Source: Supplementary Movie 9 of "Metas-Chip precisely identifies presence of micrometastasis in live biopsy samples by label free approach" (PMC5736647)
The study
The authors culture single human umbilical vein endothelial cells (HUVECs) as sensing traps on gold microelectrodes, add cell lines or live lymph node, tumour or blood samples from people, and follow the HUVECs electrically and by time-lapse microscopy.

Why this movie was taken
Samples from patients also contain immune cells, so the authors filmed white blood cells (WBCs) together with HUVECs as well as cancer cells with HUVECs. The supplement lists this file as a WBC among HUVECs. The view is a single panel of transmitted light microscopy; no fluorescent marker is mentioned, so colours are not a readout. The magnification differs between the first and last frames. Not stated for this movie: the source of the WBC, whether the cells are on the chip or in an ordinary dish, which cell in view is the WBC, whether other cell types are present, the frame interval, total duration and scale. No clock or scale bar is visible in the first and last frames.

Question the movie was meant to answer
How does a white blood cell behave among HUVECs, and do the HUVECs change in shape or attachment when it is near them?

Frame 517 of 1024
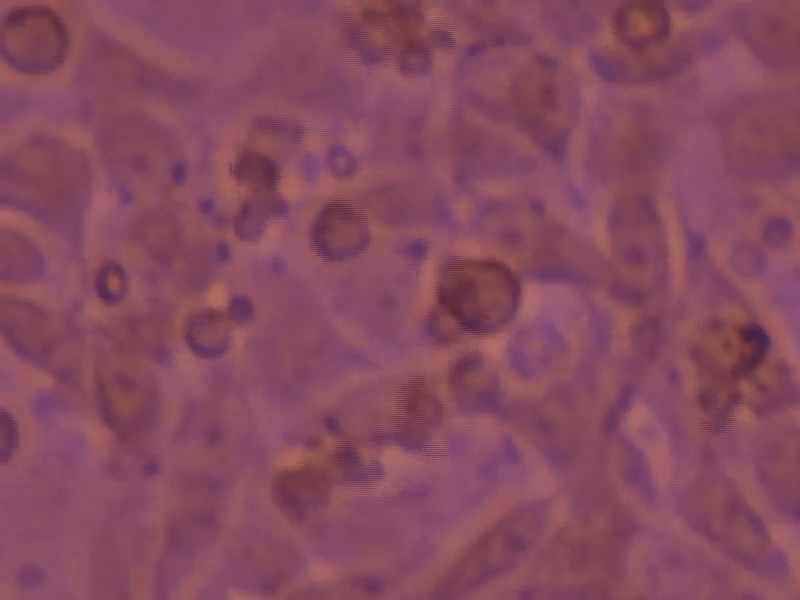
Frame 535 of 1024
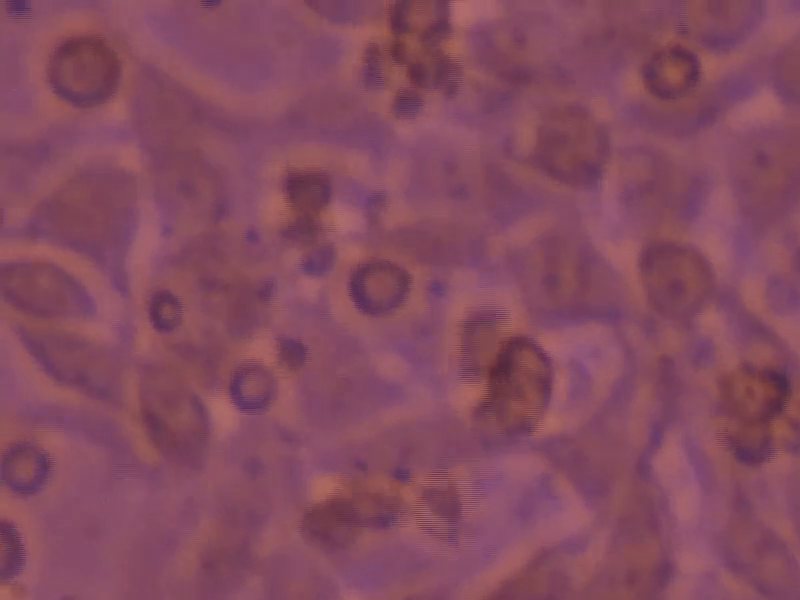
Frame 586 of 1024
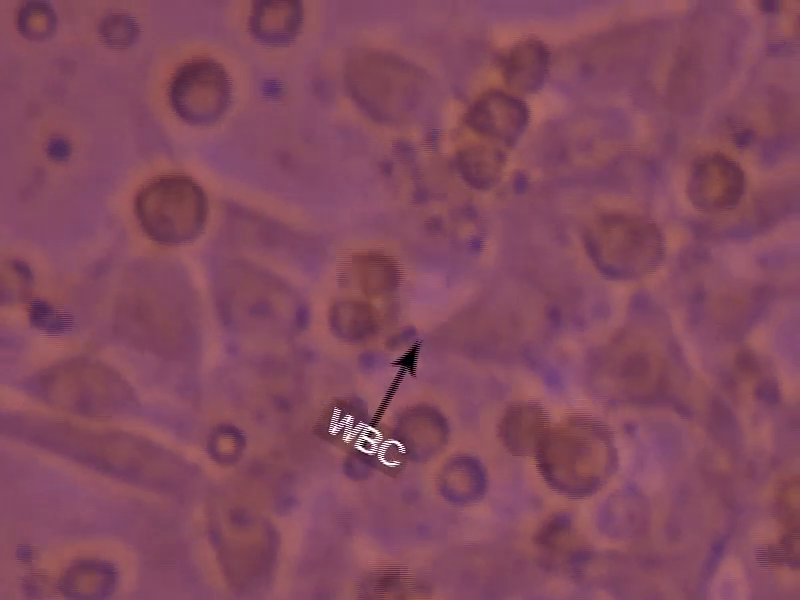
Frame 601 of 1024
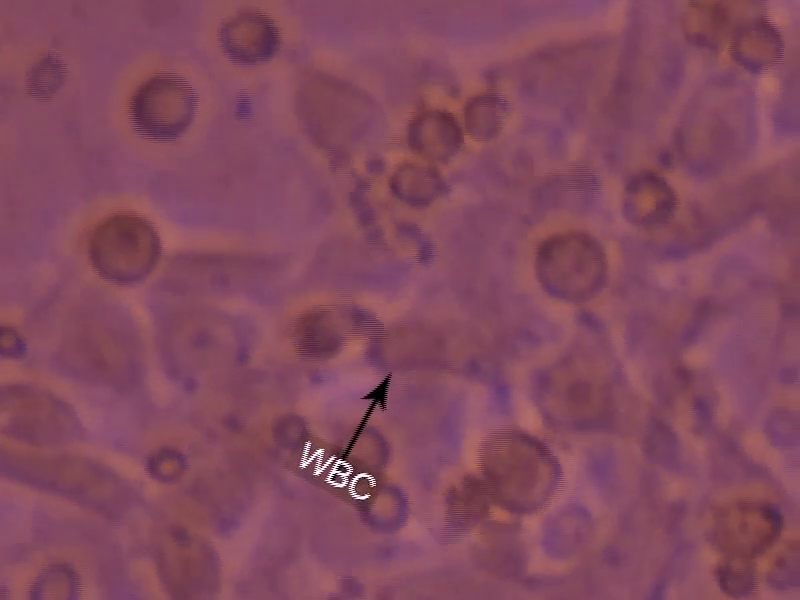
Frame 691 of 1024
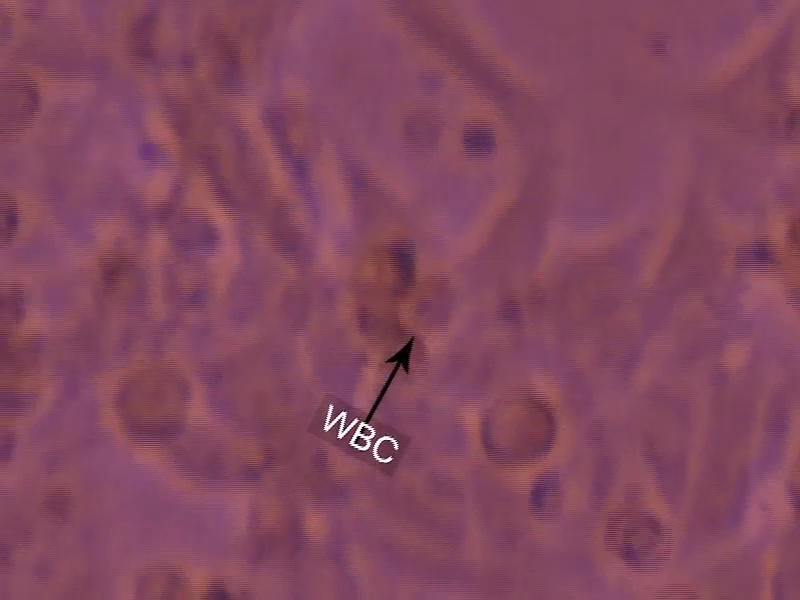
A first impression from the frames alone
The labelled WBC loses its raised body at a HUVEC edge, travels almost unseen, and re-emerges as a dark cell. Seen: the WBC is a clear round body at the HUVEC edge at about frame 587. Two frames later it is gone and the edge is blunter and darker. At 601, 614 and 644 the label points to flat endothelium with no sharp cell body, and a dark cell reappears at about 663–673. On top of a HUVEC later in the movie (about 781–785) the WBC keeps a sharp outline. Known: T cells beneath endothelium flatten in the narrow gap (PMC5810271). Inference: the WBC entered at a free edge, without a sealed junction to cross, and migrated beneath the HUVECs. For the biochip this matters because a cell between HUVEC and electrode could change the electrical seal without HUVEC retraction.

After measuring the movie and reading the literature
Labelled white cell vanishes beside a vessel cell
In one event in one film, a labelled white blood cell disappears at the edge of a vessel-lining cell and a similar cell appears later in a nearby gap, which fits familiar crawling beneath the cell layer, but the film cannot show that it is the same cell or which side of the layer it was on.

The movie follows leukocytes crawling among loosely packed HUVECs, with an editor's pan and a 'WBC' arrow added on top. The question is whether the labelled cell crept under the endothelium between frames 587 and 663. This is one event in one movie. The decisive tests (depth, an unannotated track, impedance) cannot be run on this file, and the one track available, the label, speaks against a simple journey.

The disappearance is seen. With panning removed, a round cell lies next to a tapered HUVEC tip up to 587 and is gone at 589, in both video fields, while neighbouring cells remain sharp. The blob measure does not mark that moment (8.7 before, 8.6 after); it falls to 5-6 at 613-661, against 13 for the first labelled WBC and 11.5 at 663-679. No cell is in the clear opening at 661; one is at its edge at 663 and round at 665.

The journey is not seen. In background coordinates the arrow leaves the tip, reaches (8,432) at 623, returns by 641, goes out to (9,429) by 653 and then to the opening. It moves like a keyframed graphic and often misses the visible cell. A flat ring-like cell in the sheet persists beside the re-emerged one. Frames 617-619 and 649-659 are degraded. The blunter, darker HUVEC tip is no trace of a passenger: it goes from about +13 to -6 at 589 and is still about -6 at 669. A HUVEC margin spreading into the gap is simpler.

Going under the HUVEC remains the likeliest single reading, at about 45%. Phase-darkening beneath HUVECs is an accepted sign of transmigration (PMC3634075), and flattened crawling under endothelium is established (PMC5810271; PMC8167051). A swapped identity, or flattening on top, are serious rivals: the one on-top comparison, at 783, stays sharp, but the labelled cell also pales on open substrate at 683-685.

The paper reports leukocyte transmigration without retraction in general terms and in fixed images (Fig. 6), and cites this movie only for lack of disturbance. None of four other movies, sampled, shows a repeat. The proposed change in electrical seal is untested. If real, this is known biology seen with weak optics.

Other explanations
1. Different cells, about 27%. FOR: crowded field of similar round cells; identity is carried only by a keyframed label whose path doubles back; degraded gaps at 617-619 and 649-659. AGAINST: the annotator may have had the raw series; the second cell appears at a cell margin.
2. Same cell, flattened on top of or between HUVECs, about 22%. FOR: the labelled cell loses contrast on a bare area too (683-685); no z information. AGAINST: at 783 a cell over a HUVEC keeps a sharp outline, but that is 1 cell and 1 crossing.
3. Cell detached or left the focal plane, or pure video artefact, about 6%. FOR: panning and blending degrade several frames. AGAINST: focus and field difference at 587-591 are normal.
Separate point, inference: the tip blunting is best read as the HUVEC margin spreading into the gap, because it persists; registration drift is a caveat.

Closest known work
Nearest: PMC3634075 (opened): human neutrophils on TNF-activated HUVECs in phase contrast every 5 s; complete transmigration is defined as the whole cell being phase-darkened beneath the endothelium, followed by migration under it. Same: endothelial cell type, optics, sign. Differs: intact layer with junctions, not a sparse layer with free edges. What is left as new is only entry at a free edge and exit to bare substrate, and neither is demonstrated here.
PMC5810271 (opened): T cells crawl under endothelium, flattened and slower, by interference reflection microscopy. Differs: shows the basal side; enters through junctions.
PMC8167051 (opened): neutrophils crawl under HUVECs around focal adhesions and change shape (TIRF). Same proposed behaviour, with axial evidence.
PMC5321563 (abstract opening only): lymphocytes crawl inside liver sinusoidal endothelial cells; a different route.
PMC3608600 (searched within for phase terms, no match).

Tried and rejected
Focus loss as the cause of the 587-589 loss: rejected, sharpness nearly unchanged. Frame blending at 587-589: rejected, fields agree. Tip darkening as the hidden cell: not supported, it persists after re-emergence. The faint ring in the sheet as the hidden WBC: unlikely, it coexists with the re-emerged cell. The small ring-like particle beside the tip (about 595-647) as the WBC: thought too small by eye, not proven. The arrow as a position record: rejected, it doubles back and sits off the cell. Blob strength as a marker of the moment of disappearance: failed, 8.7 before and 8.6 after. Searches for phase-dark or reverse transmigration gave nothing closer.

